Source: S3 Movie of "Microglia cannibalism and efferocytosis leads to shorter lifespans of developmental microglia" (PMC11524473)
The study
The authors use transgenic zebrafish, time-lapse confocal imaging and tracking of individual cells to study the lifespan and fate of microglia, the brain's resident phagocytes, while the brain is being built.

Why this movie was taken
Small GFP+ pieces are seen in the brain as well as whole GFP+ cells, and the authors call these pieces debris. They needed to check whether the pieces are separate objects or thin extensions of attached cells. The fish is a living, anaesthetised Tg(pu1:GFP) larva (pu1:Gal4-UAS:GFP), filmed from 4 days post fertilization; no drug or injury is mentioned. GFP fills the cytoplasm of pu1+ cells, meaning microglia, though the line can also label other macrophages. Single greyscale panel, spinning disk confocal. Images were taken every 5 min; the caption says a 24-h time lapse, but the clock in this file runs from 00:00 to 13:20 (read as h:min). Scale bar 10 µm. A red arrowhead in the first frame is not explained in the caption; it probably marks a small GFP+ piece to follow.

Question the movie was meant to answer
How do the small GFP+ pieces and the whole GFP+ cells each behave over time, and are they connected?

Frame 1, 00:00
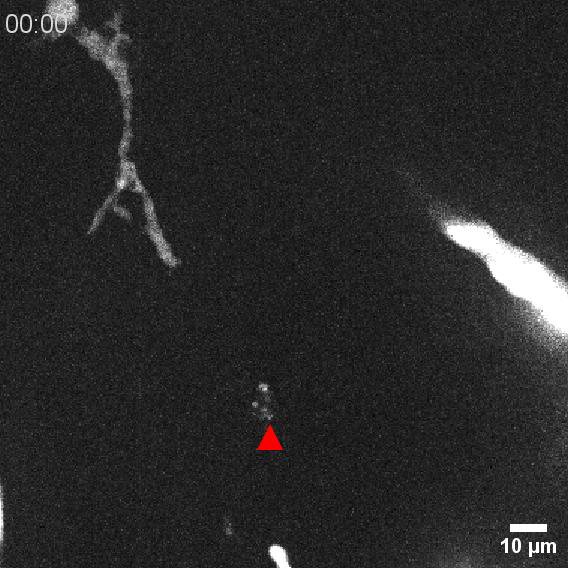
Microglia are the macrophages that settle in the developing brain, where they extend and retract processes to sample the tissue and engulf dying neurons. Here pu1-driven GFP fills their cytoplasm, so a living cell should appear as a continuous soma with branches. A fragment shed by a GFP+ cell, or the remains of a dead one, could also carry GFP, as could cargo inside a cell too dim to see. The movie tests whether such pieces move and persist independently, or are process tips whose connecting stalk is too thin or out of focus.

At the start, one cell has the branched form expected of a surveying microglia: from a rounded body, a process tens of micrometres long forks into finer arms. Near the arrowhead, GFP sits instead in a few puncta of about 1–2 µm, clustered within roughly 10 µm, with no visible soma or stalk. The nearest visible arm ends about 40 µm away. This broken, granular pattern favours debris, but one time point cannot exclude a hidden link. A fainter speck lies farther off, near the tip of a much brighter GFP+ structure. The large, saturated elongated profile is GFP+, but its shape alone does not identify it as a microglia.

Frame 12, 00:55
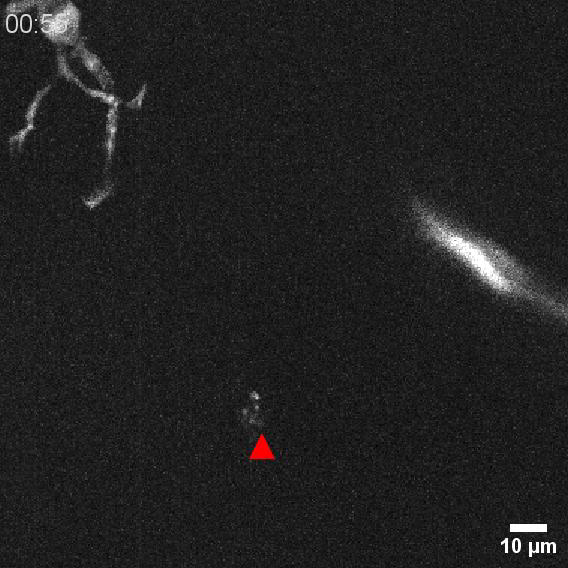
The branched microglia keeps remodelling its arms while the puncta near the arrowhead barely change, so the two behave independently. The cell pulls back its long forked process: the tip withdraws about 30 µm in the first 20 min, and by 00:35 only a short stub is left. It then sends out a thin new arm roughly 30 µm long within about 10 min, which thickens by 00:55 as another arm appears on its other side. Such reversals probably reflect cytoskeletal turnover as the cell samples new tissue.

The puncta keep their loose arrangement, shifting only 3–4 µm, perhaps by tissue drift. They persist although the nearest visible arm is now almost 70 µm away, which argues against their being its tip. A hidden link to another cell remains possible: at 00:30 this microglia's own retracting arm briefly looked broken. The other faint speck elongates, then disappears, so it may be a passing protrusion. The bright elongated profile changes shape and dims, probably by moving out of focus.

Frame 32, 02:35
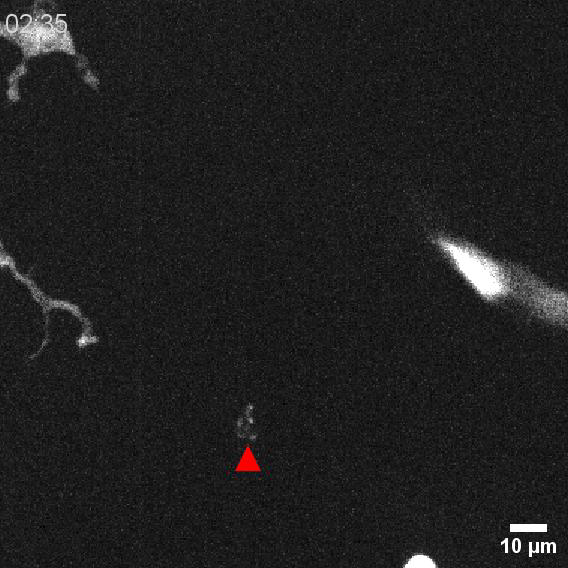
The puncta persist as a separate object while microglial arms come and go around them, strengthening the case for debris. They keep their loose cluster through 02:35, drifting only about 3–5 µm with slight rearrangement; the arrowhead shifts with them. Without a visible soma or growing arm, this resembles slow passive displacement rather than process motility, though an unseen cell could still hold them.

Meanwhile the branched microglia thickens one process and extends its tip nearly 40 µm between 01:10 and 01:35, coming within roughly 30 µm of the cluster before pulling back. Its fine end splits and loops, then shortens, with another brief advance at 02:10. Most of the remaining length is lost between 02:20 and 02:35 as the soma broadens, perhaps taking up the withdrawn cytoplasm. The arm never visibly contacts the puncta.

A second process enters by 02:15 and forks by 02:25, its soma out of view, also without coming nearer than about 40 µm. The bright profile vanishes and returns while the puncta stay sharp and evenly bright, so it is probably moving in and out of focus itself.

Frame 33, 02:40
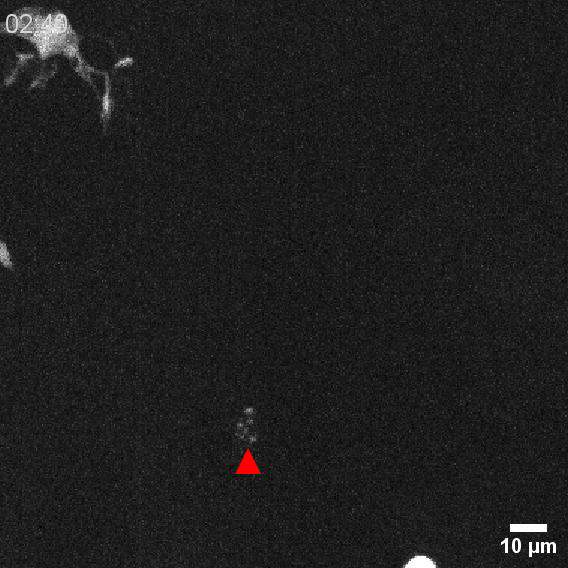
The branched microglia has switched from withdrawing to extending: within 5 min the arm nearest the cluster gains about 12 µm, and the opposite side of the cell becomes a set of short arms. This probably reflects local actin-driven protrusion fed by the cytoplasm gathered in the soma. One short GFP+ piece beside the growing arm looks almost detached, but a faint curved strand seems to join it to the cell, so a microglial tip can mimic a fragment.

The forked process of the neighbouring cell is gone except for a stub at the field edge. Losing roughly 30 µm in 5 min would be a fast retraction, so part of it may have left the focal plane.

The puncta stay put, within about 1 µm, and neither growing nor disappearing arms disturb them. The bright profile vanishes again while the puncta stay in focus, so movement of that structure itself remains a better explanation than a shift of the whole imaging plane.

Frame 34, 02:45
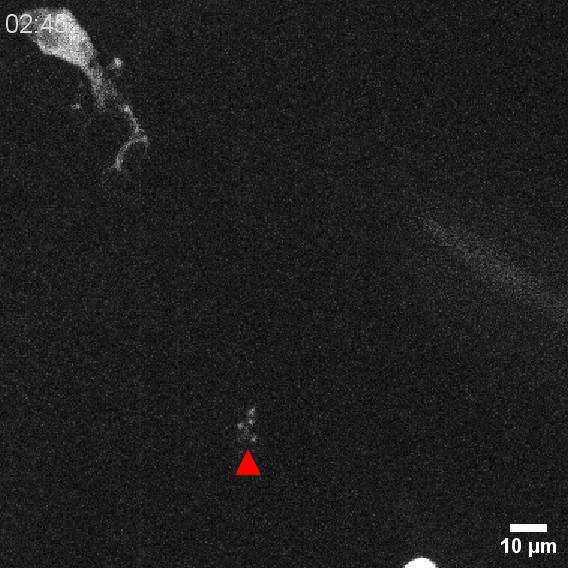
The branched microglia is now polarising: it pulls in the short arms on one side and puts its cytoplasm into a single leading process. Its soma, broad at 02:40, has become elongated and tapers into that process, whose tip gains about another 12 µm in 5 min and ends in a hook with fine side branches. Actin-driven protrusion at the tip, with contraction elsewhere, would probably explain this. The hook may be bending around unlabelled cells.

The short piece beside this arm has rounded up and moved a few micrometres closer to the cell, as expected if it is a retracting tip. A new speck of about 2 µm lies where the short arms were, with only a hint of a link; it could be an arm's remnant or a shed fragment.

The puncta keep their place and pattern to within about 1 µm, still roughly 75 µm from the advancing tip, so its growth does not move them. The neighbour's stub is gone, and the elongated profile returns faint and blurred while the puncta stay sharp, consistent with it lying at another depth.

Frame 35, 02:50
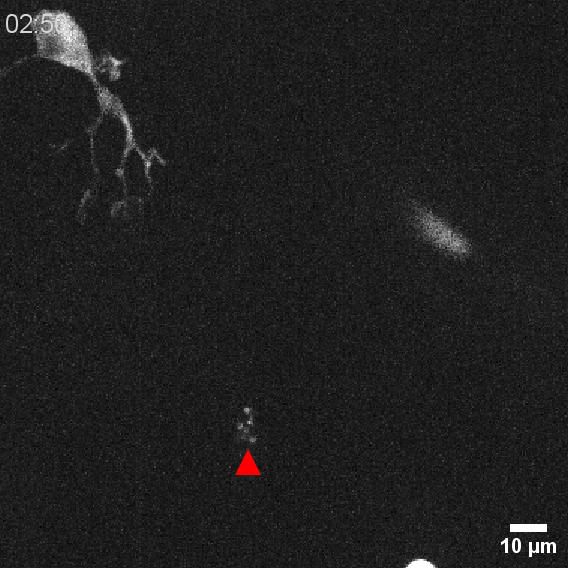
The branched microglia is turning its single leading process into a fan of fine branches, which probably widens its search of the tissue. The former hook has been replaced by three or four thin arms, and the front has advanced roughly another 12 µm. A thin strand on the soma's other side and its smooth concave underside outline an unlabelled space about 25 µm across, so the cell may be wrapping something or simply bending around it.

The short piece beside the cell has sprouted small projections. I therefore correct my retracting-tip reading: it behaves like an active, probably attached protrusion. The isolated speck is no longer distinct, and a new branch passes nearby, so incorporation into that arm is possible but not shown.

The puncta grow no such projections and hold their place within about 1–2 µm, still roughly 65 µm from the nearest arm. The elongated profile has shortened to about 20 µm and brightened, consistent with a mobile GFP+ structure at another depth.

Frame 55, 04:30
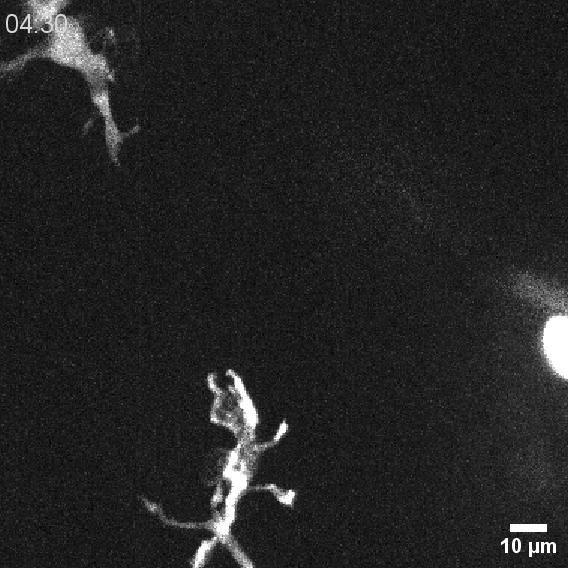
A second GFP+ cell, probably a microglia whose soma is out of view, has reached the puncta and probably engulfed them. Its process comes from about 20 µm away at 03:25 to within about 4 µm by 03:30, then makes no clear advance for 10 min while the puncta hold their pattern. By 03:45 it surges about 8 µm or more and opens a two-lobed cup over the lower puncta, leaving the uppermost outside. Only a spot matching that one is still clear at 03:50 and lies between the lips at 03:55; by 04:00 no separate puncta remain. They are thus lost in the order in which the cup covers them. By 04:15 the process has grown about 15 µm past their site.

This resembles a phagocytic cup, which in macrophages is shaped by actin; in other larval zebrafish, microglia take up most dying neurons at the tips of long branches (PMC9674339). A signal from the debris may have guided the process. The much brighter process could merely mask the puncta, so uptake is likely rather than proven. Because the process arrives from elsewhere, the puncta were not its tip, strengthening the debris reading.

The first microglia extends, retracts and re-extends, but gets no nearer than just under 40 µm, at 03:00.

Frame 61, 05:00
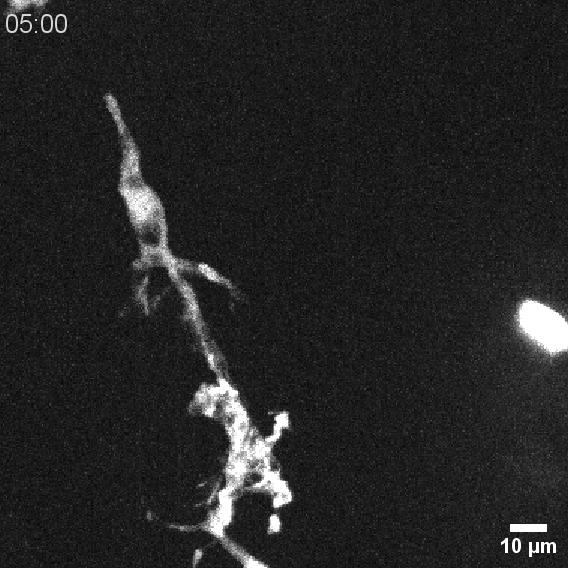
The dimmer microglia near the field edge, probably the first branched cell, switches from sampling with its arms to moving its whole body. It withdraws its leading process by 04:35, then sends out fine, short-lived arms. Between 04:45 and 05:00 its soma moves about 45 µm, more than half of that in one 5-min jump, stretching into a spindle that narrows to a tail. A leading process anchoring ahead while the rear contracts would probably explain this. As it leaves, another GFP+ body remains at the field edge, so it had lain against a neighbour. Round GFP-free spaces of about 6 µm in the soma may be phagosomes holding unlabelled cargo.

By 05:00 its new process, nearly 40 µm long, meets the tip of the brighter cell. This could be contact or overlap in depth; no fusion is shown.

The brighter cell's tip closes into a ring about 8 µm wide at 04:35, but the ring has collapsed by 04:40. It encloses GFP-free space a little beyond the site where the puncta disappeared, so it says little about their fate; no separate puncta reappear. A piece of about 4 µm appears beside its swollen side arm at 04:55 and persists at 05:00: a new shed fragment, or a tip on an unseen stalk.

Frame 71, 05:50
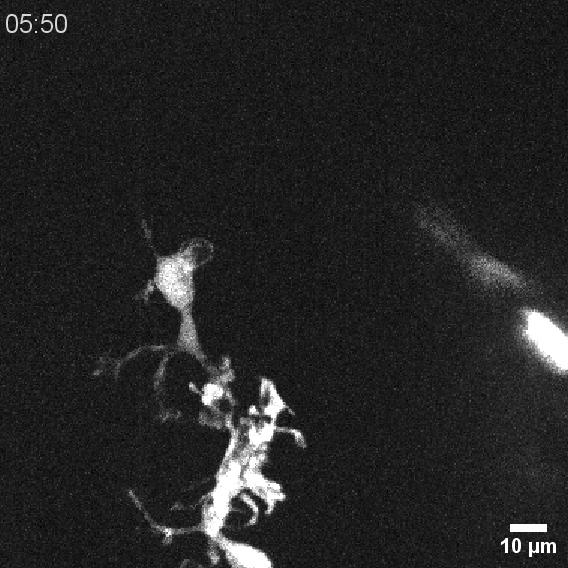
The dimmer microglia completes its body shift along its leading process. Its soma advances roughly 20 µm and changes from spindle to compact body, while the tail, about 30 µm long at 05:00, thins to a short filament. Rear contraction around a front anchor fits this. The overlap with the brighter cell persists for 50 min, favouring contact, though their unequal GFP levels show no sign of cytoplasmic mixing.

From 05:15 a looped arm repeatedly encloses a GFP-free space beside the soma, and by 05:50 it forms a ring of about 8 µm, possibly a phagocytic cup. The soma's own GFP-free spaces fade by 05:35, through shrinkage or a shift in depth.

Isolated-looking scraps at 05:40 lie where two curved, attached arms appear by 05:50, so they were probably arm tips. Likewise, I now favour an attached tip for the 4 µm piece: by 05:15 it joins the brighter cell's side arm. No separate puncta reappear, so engulfment remains likely.

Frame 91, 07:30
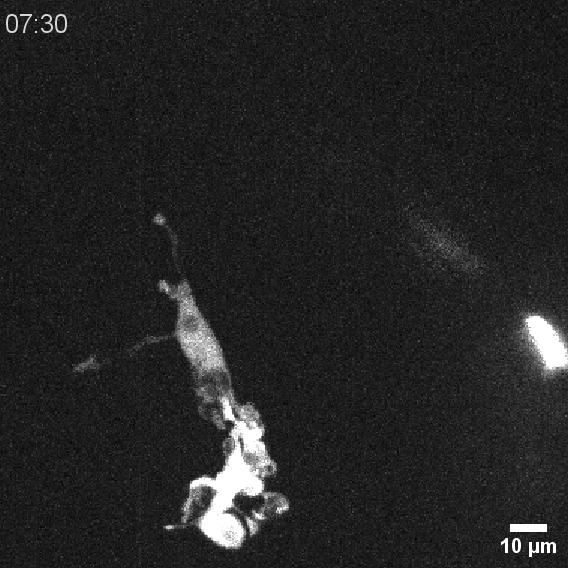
The dimmer microglia now draws its whole body toward the brighter one. Its soma holds still until 06:05, then slides about 15 µm along the process linking them by 06:25, and settles by 06:40 with its end against the brighter cell. Contraction toward an adhesive anchor would explain this quick move followed by a stop. Earlier trailing arms are replaced by branches that later thin to a filament. The GFP boundary stays sharp through 07:30, arguing for contact without fusion.

At this interface the dimmer cell holds a rounded, GFP-poor pocket of about 8–9 µm by 07:15, possibly a phagosome, though the nucleus or overlap could contribute. The ring noted at 05:50 has opened or withdrawn by 06:05, so it was probably not lasting uptake.

The brighter cell pulls its soma into view and exchanges many fine branches for rounded lobes, some hollow: phagosomes, blebs or curled ruffles. The dimmer cell's side arm often looks like a detached tip, yet its faint stalk recurs; no separate puncta return.

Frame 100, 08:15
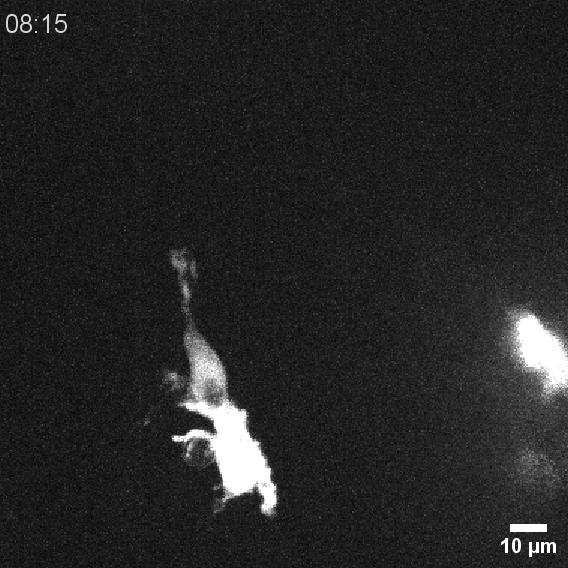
The brighter microglia is pulling itself together against the dimmer one, changing from a branched cell into a compact body. Its far rounded swelling, still large at 07:50, dwindles by 08:00 and is gone by 08:10, while the part at the interface thickens into a block about 30 µm long. Its cytoplasm has probably flowed inward under cortical contraction. It also sends out a side arm ending in a 4 µm bead on a thin stalk (07:40–07:50), which is gone by 08:00: another attached tip that could pass for debris.

Its hollow loop around a 7–8 µm space at 07:50 has opened by 08:00, and another thin-walled pocket appears by 08:15. Such brief pockets suit ruffles or unsuccessful cups better than completed uptake.

The dimmer cell withdraws its long side arm within 10 min and shortens toward the contact. At 08:10 a bright tongue overlaps its flank, but the GFP boundary remains, so neither fusion nor engulfment is shown. Faint scraps beside it at 08:15 lie near an arm seen at 08:10, so their attachment is unresolved.

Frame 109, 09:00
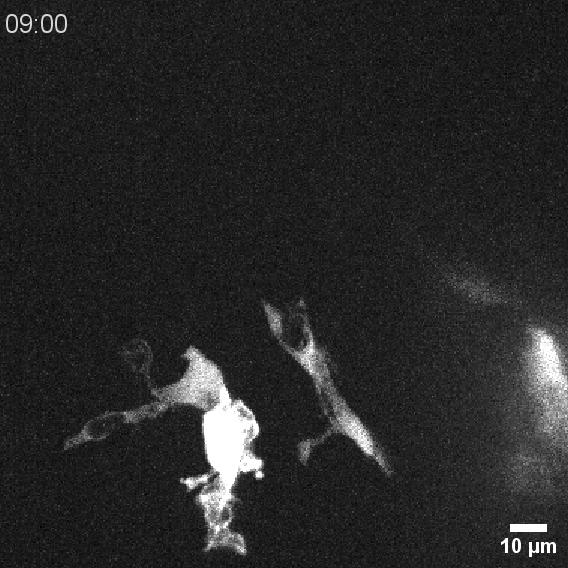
A third GFP+ cell, probably another microglia, moves into view and shows how a living cell can pass for debris. At 08:20 it is a faint streak near the field edge; by 08:25 a thin, interrupted line reaches about 25 µm farther in. At 08:30 only separate faint streaks are seen, at 08:35 a forked piece, and by 08:40 a continuous branched process, which thickens into a spindle about 60 µm long by 09:00. Because its front advances from the edge along one line, it probably extended or migrated in, though a change of depth could explain the gaps. Its forked end borders a GFP-free space, and its beaded side arm ends about 12 µm from the brighter microglia without touching it.

The dimmer microglia repolarises while keeping its contact: it withdraws its long arm by 08:45 and builds another, roughly 40 µm long, on its flank. This arm grows where the 08:15 scraps lay, so they were probably attached; scraps at 08:50 likewise give way to a stalked loop by 09:00. The arm intermittently opens around one spot, perhaps wrapping an unlabelled cell.

The brighter microglia raises rounded, hollow swellings that subside and recur, suggesting blebs or ruffles, then extends a lobed, hollow process about 20 µm between 08:50 and 09:00, reversing its compaction.

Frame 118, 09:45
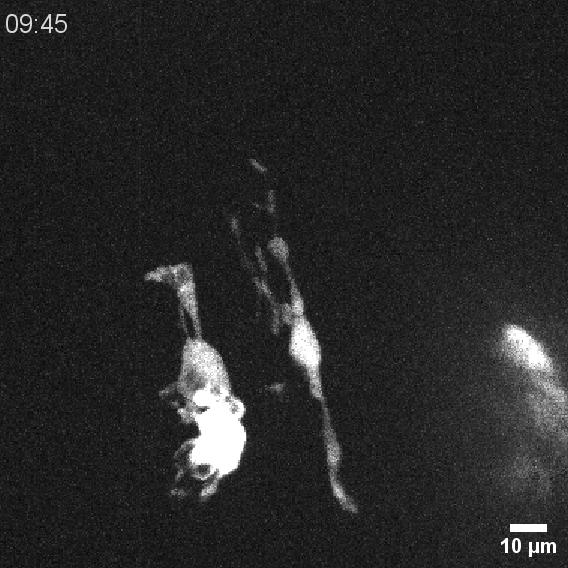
The third GFP+ cell switches from a spindle to a strongly bipolar form, reaching about 115 µm from end to end at 09:35 and still about 100 µm at 09:45, around a soma that barely moves after 09:10. The swelling below its soma empties into a thin trailing process by 09:20, while its upper fork lengthens and splits, as if cytoplasm is being redistributed into opposing arms. Those upper arms, nearly continuous at 09:40, look like separate pieces 5 min later, probably through thinning or a depth shift. A roughly 4 µm scrap between this cell and the brighter one remains unassigned.

The dimmer microglia withdraws most of its long arm by 09:10. Scraps around it at 09:15–09:20 give way to a wavy filament by 09:30, then a thick process over 20 µm long with a hooked end, so they were probably arm parts.

The brighter microglia reaches out of the field, then compacts. Its side arm holds a GFP-poor ring about 10–12 µm wide in nearly the same place from 09:05 to 09:25, about 20 min and far steadier than earlier pockets, as if it gripped one unlabelled target. The ring is open at 09:30 and gone by 09:35 without visibly moving to the soma, which fits a long but released hold better than completed uptake. Contact continues, and the GFP boundary still argues against fusion.

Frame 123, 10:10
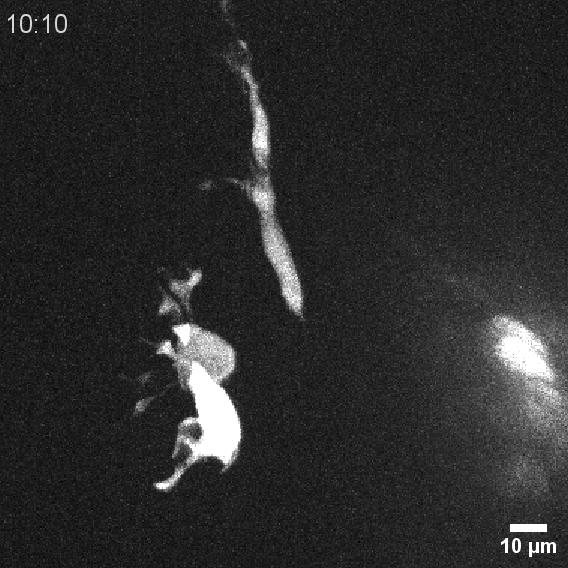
The third GFP+ cell switches from redistributing cytoplasm around a stationary soma to migrating as a whole. Its front advances at least 40 µm and leaves the field while its rear withdraws about 50 µm, roughly 35 µm of that between 09:50 and 10:00. The former soma bulge spreads into a long, smooth body, as if squeezed through a narrow path; rear contraction probably drives cytoplasm into the leading process. Its separate-looking upper pieces become one continuous process by 09:55. The unassigned scrap lies where this cell shows a faint side arm at 09:55, so it was probably that arm's tip.

The dimmer microglia rounds into a compact soma with short-lived arms. The brighter one makes a curled, cup-like ruffle about 12 µm wide at 10:00, gone by 10:05, then tapers into a wedge against its neighbour. Bright patches within the dimmer soma's outline and at its far edge could be the brighter cell's process reaching across, or transferred material; the sharp GFP boundary still argues against fusion.

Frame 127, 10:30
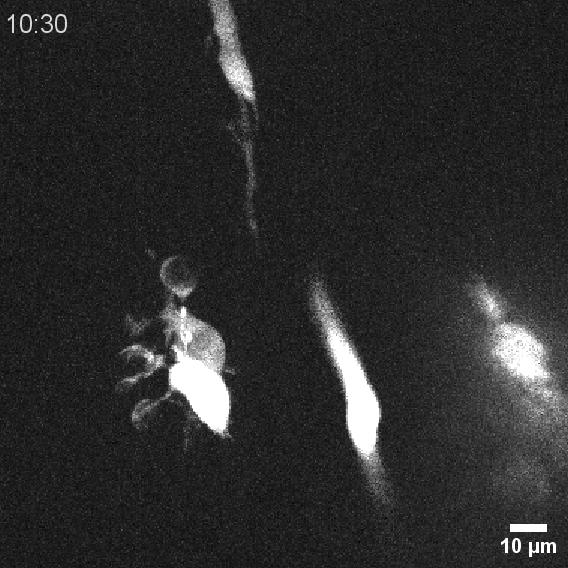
The third GFP+ cell keeps migrating out of the field by pulling its rear forward in bursts: the rear of its body jumps about 30 µm by 10:15, barely moves until 10:20, then advances about 20 µm by 10:25. This stop-and-go suggests repeated release and contraction. The filament trailing it by 10:30 is probably a retraction fibre or a thin process.

The paired microglia stay in contact. The brighter one withdraws its lower arm within 5 min and, after a spiky phase, compacts into an oval about 20 µm long. Its bright streak inside the dimmer soma's outline now joins its body, favouring a process reaching across over transferred material.

Detached-looking pieces at 10:20 rejoin the dimmer cell's arms by 10:25. One cup-shaped tip gains a faint ring at 10:25 and a clear one, about 9 µm wide, by 10:30, possibly engulfing an unlabelled cell. A similar side ring at 10:15 was gone 5 min later, so uptake is unproven.

A smooth, much brighter spindle appears at 10:20, vanishes and returns; it is probably another GFP+ cell changing depth, too large and bright to be a shed piece.

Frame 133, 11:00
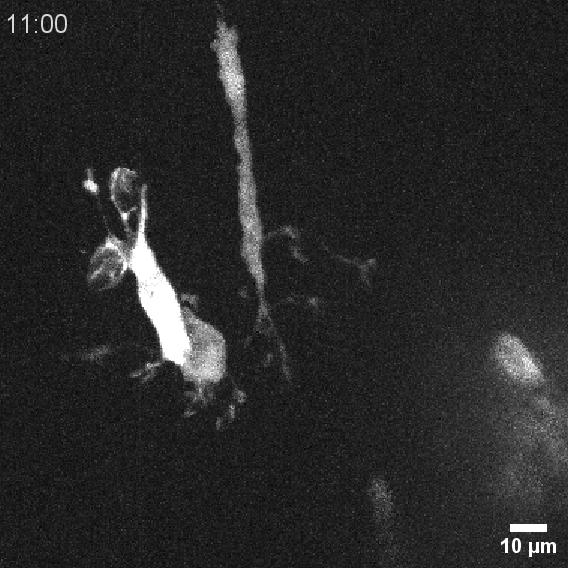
The brighter microglia breaks its compact posture and migrates past its neighbour, leading process first. A short arm at 10:45 extends and curls over the next 10 min; by 11:00 the cell body has moved into it and its rear has jumped about 20 µm in 5 min, suggesting front adhesion followed by rear contraction. The dimmer soma stays almost still, so the brighter cell slides along it, and the GFP boundary still argues against fusion. At the new front, two hollow, cup-like endings about 8–12 µm wide may probe or wrap unlabelled cells, while a bright bead sits on a barely visible stalk.

The third cell reverses: its trailing filament looks beaded at 10:35, thickens from 10:50, and by 11:00 holds a cytoplasmic column about 50 µm farther down. I therefore correct the retraction-fibre option: this was a living process. Broken-looking pieces beside it are probably its new side branches.

The dimmer cell's 9 µm ring opens by 10:40, weakening the uptake reading.

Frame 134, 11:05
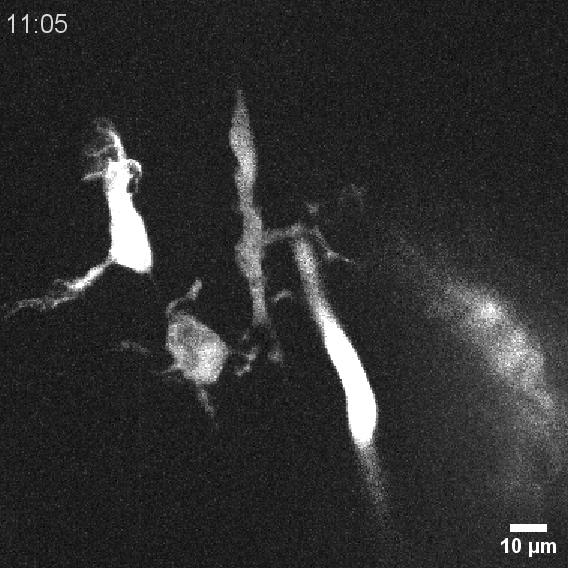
The brighter microglia completes its departure, ending a contact that had lasted about 6 h. Its rear advances another 27 µm in 5 min and leaves a gap of roughly 13 µm, crossed at most by a faint thread that may be a retraction fibre. Adhesion has probably been released at the rear while the cell contracts forward. Two separate cells with unequal GFP strongly favour contact without fusion, and the saturated streak has left with its owner, so it was not lasting transferred material. The cup-like endings give way to fine branches and a side process about 30 µm long, weakening any reading of stable engulfment.

The dimmer microglia stays put, with a GFP-poor area in its soma and a new curled arm.

The third cell withdraws its upper end by about 20 µm, and its broken-looking side pieces become a continuous forked arm, supporting the branch reading. The very bright spindle reappears beside it, where only a blurred patch lay before, probably by rising into focus. Its faint end meets this arm, but depth overlap could explain that.

